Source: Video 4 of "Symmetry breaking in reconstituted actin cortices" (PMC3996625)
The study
The authors enclose diluted Xenopus laevis egg cytoplasmic extract, with added labelled actin, in water-in-oil emulsion droplets. ActA, a bacterial protein that activates Arp2/3 and so promotes branched actin networks, is made amphiphilic so that it goes to the water-oil interface. They study how actin behaves in this cell-free, cell-sized compartment. The extract contains its own myosin and other actin-binding proteins.

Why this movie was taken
It follows one large droplet kept at 20°C over time. Scanning confocal, single z-plane. Left: bodipy-conjugated ActA (green). Centre: rhodamine-labelled actin (magenta), which shows monomers and filaments together. Right: overlay, whitish where both signals are strong. The printed clock gives time from droplet formation and runs from 30:00 to 50:00, read as min:s; about 20 frames, so roughly one per minute. Field of view 109 µm wide, probably per panel (not stated).

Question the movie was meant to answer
How are actin and ActA distributed at the edge and inside of the droplet, and what, if anything, changes in them or in the droplet's outline over time?

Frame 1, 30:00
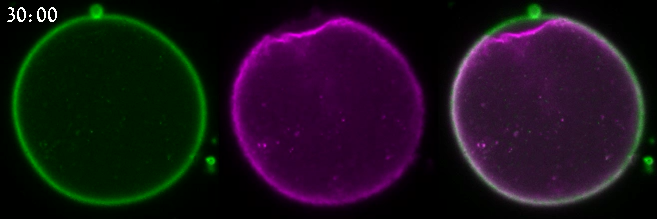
The system is a cell-sized droplet of frog egg cytoplasm with an artificial cortex. Amphiphilic ActA collects at the water-oil interface and activates the extract's Arp2/3, which should nucleate branched actin filaments there. New subunits are expected to insert near the interface while disassembly returns monomers to the interior. The extract's own myosin and crosslinkers can put such a network under tension. The experiment therefore asks whether an actin shell built this way stays evenly attached to its boundary or reorganises under its own forces.

At 30 min the shell is built but already asymmetric. ActA lines the whole interface in a nearly even, round ring, with little in the interior. Actin is enriched along most of that ring, over a dimmer interior pool of probably mostly monomer, dotted with small actin-rich aggregates. At one pole, however, the actin layer has left the interface and spans inward as a bright, slightly wavy sheet, leaving an actin-poor pocket beneath an ActA-coated edge that keeps its curve. So ActA alone does not guarantee a dense attached network. Myosin-driven tension peeling the cortex away is my leading guess, but inward buckling from growth stress is also possible, and a single frame cannot separate them.

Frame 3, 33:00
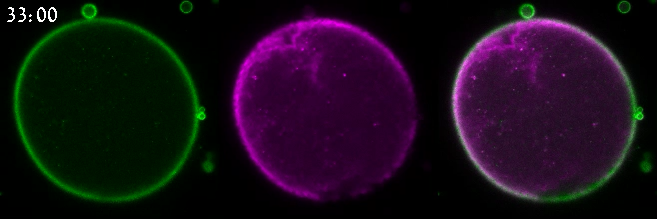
The actin shell has begun to flow over a boundary that stays closed: ActA still forms a continuous ring while actin redistributes beneath it. By 32 min the detached sheet has given way to a folded mesh, and actin again lines the interface where the pocket was. New Arp2/3-driven assembly on the exposed ActA could have refilled it, or the sheet could have fallen back; the two-minute jump, which probably also changed the plane, hides which.

Meanwhile a weak zone opens almost opposite. There the actin layer turns faint and ragged, leaving mostly ActA, and this stretch roughly doubles in length by 33 min. Between 32 and 33 min the fine texture of the cortex slides away from it on both sides, at about 2 to 3 µm/min, toward the old pocket. The interior actin drifts the same way at about 2.4 µm/min. Flow in opposite senses around the ring rules out shell rotation as the main cause. It fits contraction gathering the shell into a cap, probably through myosin. A diffuse actin strand reaches inward from there. The slightly smaller outline may still be a focus shift.

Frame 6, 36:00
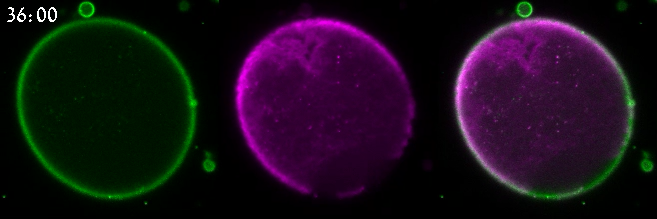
The actin shell has opened into a clear gap, and both sides flow away from it toward the cap. Between 33 and 36 min the ragged, faint actin opposite the old pocket gives way to a nearly bare arc. One shell edge recedes by about 5 µm; the other retreats further, by roughly 10 µm, breaking into uneven pieces. The cortex on both flanks slides capward at about 2 µm/min. Because the flanks move in opposite senses around the ring, rotation cannot explain this. Contraction, probably by myosin, fits best, although a changing plane still affects details.

ActA still spans the gap, so losing actin does not require losing its nucleator there. A short actin arc inside the gap at 36 min could be a remnant, a piece moving into the plane, or fresh Arp2/3-driven assembly.

The interior is moving too. Its texture drifts toward the cap at about 2 µm/min, fastest on the gap side, and a darker zone appears beside the gap. Free monomer should even out within about a minute, so I revise my earlier view: the interior probably holds a sparse filament network that contracts with the shell. The folded mesh near the cap persists but loosens, and the outline becomes slightly oval, longest along the cap-gap axis.

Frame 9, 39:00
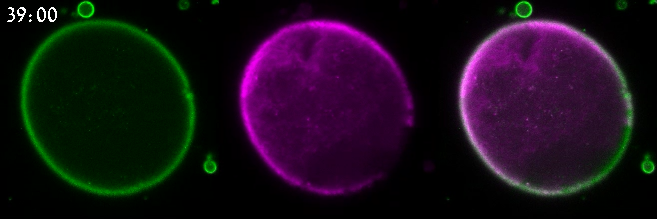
The actin shell keeps flowing out of the gap while thin new actin appears inside it. One edge withdraws, breaking into clumps by 37 min and ending abruptly by 39 min. On the other side the thicker cortex also continues to recede, and the isolated arc lengthens and joins it as a thin, uneven layer. The older cortex flows away from this stretch at about 1 to 2 µm/min, so sliding from the shell cannot supply the layer. Fresh Arp2/3-driven assembly on exposed ActA is the better explanation, with actin entering the plane as the alternative.

The two flanks move in opposite senses, so this is contraction toward the cap, probably by myosin, rather than rotation. The ActA-rich rim spot, a small droplet that docked from outside, is carried along at about the speed of the actin beside it.

ActA remains continuous across the gap. The interior network also moves capward, now at about 1.2 µm/min, and the zone beside the gap stays actin-poor. Actin near the cap thickens, and the mesh blurs into a broad haze around a persistent cleft. The outline shrinks by about 3% and stays slightly oval; neighbouring droplets changing focus leave true shrinkage uncertain.

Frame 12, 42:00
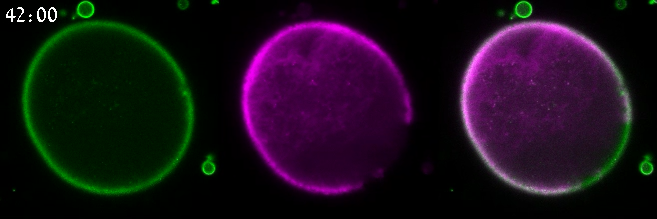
The actin shell is losing the outer part of its recently refilled stretch, and the gap is widening again, mainly from one side. The thin layer extends farther into the gap and turns beaded at 40 min, then breaks behind its tip. By 42 min the continuous shell ends roughly 10 µm behind that tip, leaving a few fragments that have hardly moved. Behind the break, cortex still flows toward the cap at about 1 to 2 µm/min, so tension probably tears this weak layer, although local disassembly could also thin it. What remains of the layer brightens, which suggests assembly is thickening it as it is carried away.

The opposite edge stays abrupt and recedes by only about 2 µm, and its flank has slowed to under 1 µm/min. The outline barely moves, so focal drift is a poor explanation for the break. The refilling was thus partly transient. ActA remains continuous across the gap, so its presence alone does not keep a dense actin layer there.

Inside, the network still drifts capward at about 1 µm/min, and the actin-poor zone beside the gap becomes better defined. Near the cap, the cleft persists but softens as haze fills in around it, and the cortex's sharp thickness step smooths out as the cortex carries it along.

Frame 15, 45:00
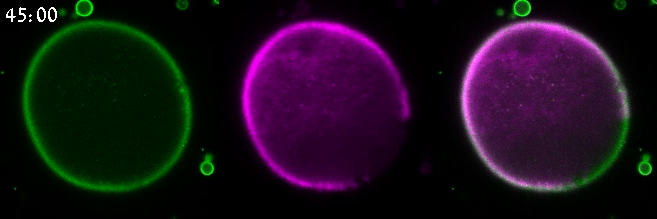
The actin shell is drawing a leftover fragment back toward its torn edge, and gap opening has slowed. The small actin piece stranded inside the gap slides about 8 µm along the interface, fastest by 43 min, while the continuous edge behind it recedes by only about 2 µm. The fragment therefore closes in on the shell and also shrinks. The cortex farther back flows toward the cap at only about 1.1 to 1.4 µm/min, so the fragment outruns it. Thin filaments too sparse to see probably tether it to the shell and shorten, with myosin as the likely motor, although partial disassembly could contribute. At the opposite edge the cortex becomes slightly blunter and brighter but moves only about 1 µm, as its flank flow falls to roughly 0.4 µm/min.

ActA still lines the gap, yet no dense actin layer regrows. Assembly there is probably limited by something else, or new filaments are removed as they form. The weak edge recedes more slowly than the cortex behind it flows away, so some actin is probably still being added there.

The interior network remains denser toward the cap, but its capward drift has dropped to about 0.5 to 0.8 µm/min. The cleft persists as a compact actin-poor pocket. The outline barely changes.

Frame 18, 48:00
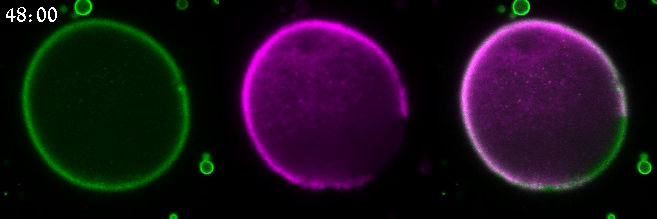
The torn actin shell has stopped receding and is reaching back into the gap from its weak side, even though the cortex behind that edge is still flowing away. The broken edge and its fragments become one thin, uneven layer by 47 min, and by 48 min this layer ends several micrometres farther into the gap than at 45 min. Meanwhile cortex on that flank moves toward the cap at about 0.7 to 1.2 µm/min. An edge that advances against its own flow must gain actin, so ActA-driven Arp2/3 assembly now probably outpaces removal by flow and disassembly. This is the second partial refill. A small droplet coming into focus means that a changing plane could also add actin here.

The same stretch is poorly anchored or sparse. From 46 min a small notch forms on its outer face, and by 48 min ActA shows there with little actin over it. It lies where the flowing cortex meets the thin layer, so stretching may have opened it.

The opposite edge stays abrupt and nearly fixed, with little flow behind it. The cap, its actin-poor pocket and the graded interior persist, and the interior drifts capward by only about 0.2 to 0.5 µm/min. Contraction has weakened and become one-sided, but has not stopped.

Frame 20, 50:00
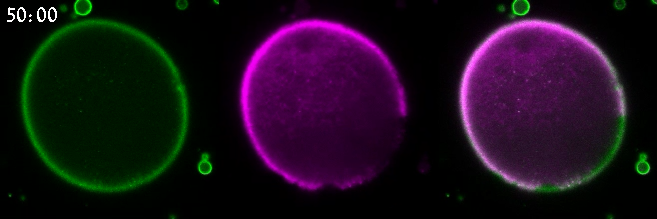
The weak side of the actin shell is splitting again, this time behind its edge. The notch seen at 48 min widens to very roughly twice its length, exposing ActA and nearly isolating the thin layer beyond it. That layer reaches slightly farther into the gap by 49 min, then looks more beaded at 50 min. The cortex on the cap side of the notch still flows capward at about 0.5 to 0.7 µm/min, so tension on sparsely crosslinked, newly built cortex would probably open such a hole, though local disassembly could too.

Faint actin specks now dot the bare interface beside the abrupt, fixed edge, whose flank shows no measurable flow. They may be early Arp2/3-driven assembly or fragments entering the plane.

The cap, actin-poor pocket and denser interior near the cap persist. The outline is smooth but slightly oval, about 9% longer than wide, with its long axis roughly from cap to gap. Over the movie, actin flowed into a cap while ActA stayed continuous and fairly even. Actin probably slips over ActA, or mobile ActA redistributes along the interface. Myosin remains the likely driver, but testing that would need its inhibition.

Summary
Amphiphilic ActA coats the water-oil interface and should activate the extract's Arp2/3, building a branched actin shell there, while turnover exchanges subunits with the interior and myosin probably adds tension. At 30 min actin lined most of the ActA ring but had peeled inward as a sheet at one pole. By 32 min actin lined that pole again, with a folded mesh inside. From 32 to 36 min the shell opened almost opposite, and the cortex on both sides of the gap flowed toward the old detachment site at about 2 to 3 µm/min, thickening there into a cap. The interior actin flowed the same way. Flow then slowed, to about 0.6 µm/min on one flank and nothing measurable on the other by 50 min. The gap edge on the quiet flank stayed abrupt and nearly fixed. The other was unstable: it refilled thinly by 39 min, broke up by 42 min, partly refilled by 48 min and split again by 50 min, while the cortex behind it kept flowing away. The system thus turned a mostly closed shell into a lasting cap with a gap by convergent cortical flow, probably actomyosin contraction, with new assembly partly refilling the weak side.

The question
The movie answers this largely for distribution. ActA stays continuous and fairly even around the edge, with little inside, whereas actin goes from a nearly complete shell with local detachment (30:00) to an open shell (36:00) and a persistent cap and gap (42:00, 45:00, 50:00). Interior actin follows the same polarity. The outline shows no local dent where actin is lost, but it turns slightly oval, from about 4% to 10% longer than wide by 36:00, with its long axis roughly from cap to gap. It also looks about 11% smaller in diameter by 42:00 and then nearly constant; neighbouring droplets change focus over the same period, so true shrinkage is unproven. Opposite flow on the two flanks rules out rotation as the main cause. The motor is not reported here: myosin is likely, since inhibiting it slows actin waves in similar extract droplets [PMC7295813], but no perturbation was made.

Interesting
1. Actin leaves the interface while ActA remains (30:00, 36:00). The shell may slide over ActA, or mobile ActA may refill bare areas. Sliding would differ from liposomes in which branched actin forms a membrane-bound, no-slip cortex [PMC11236970]. I am confident of the separation, but not of its mechanism. FRAP of ActA in the gap, or a stronger membrane-actin linker, would test it.

2. The two gap edges behave differently. One is abrupt, with flow behind it fading to nothing; the other refills and fragments, even advancing while its cortex flows away (45:00 to 48:00). The weak edge may balance Arp2/3 assembly against flow, tearing and disassembly. Rapid exchange is plausible: a bleached strip of cap in another movie from this study largely refills within about 2.5 min. Confidence is moderate, because a changing plane could mimic refilling. Fast z-stacks with Arp2/3 or myosin inhibition during refilling would help.

3. Interior actin moves with the cap. It drifts capward at about 2.5 µm/min at first and 0.3 µm/min at the end, faster on the gap side for most of that time, and stays sparse beside the gap although free monomer should even out. Its speed falls as cortical flow slows, so an interior network is probably mechanically coupled to the shell. The drift is clear; the coupling is inferred. A filament-specific probe, interior FRAP and laser cutting between cap and interior would test it.

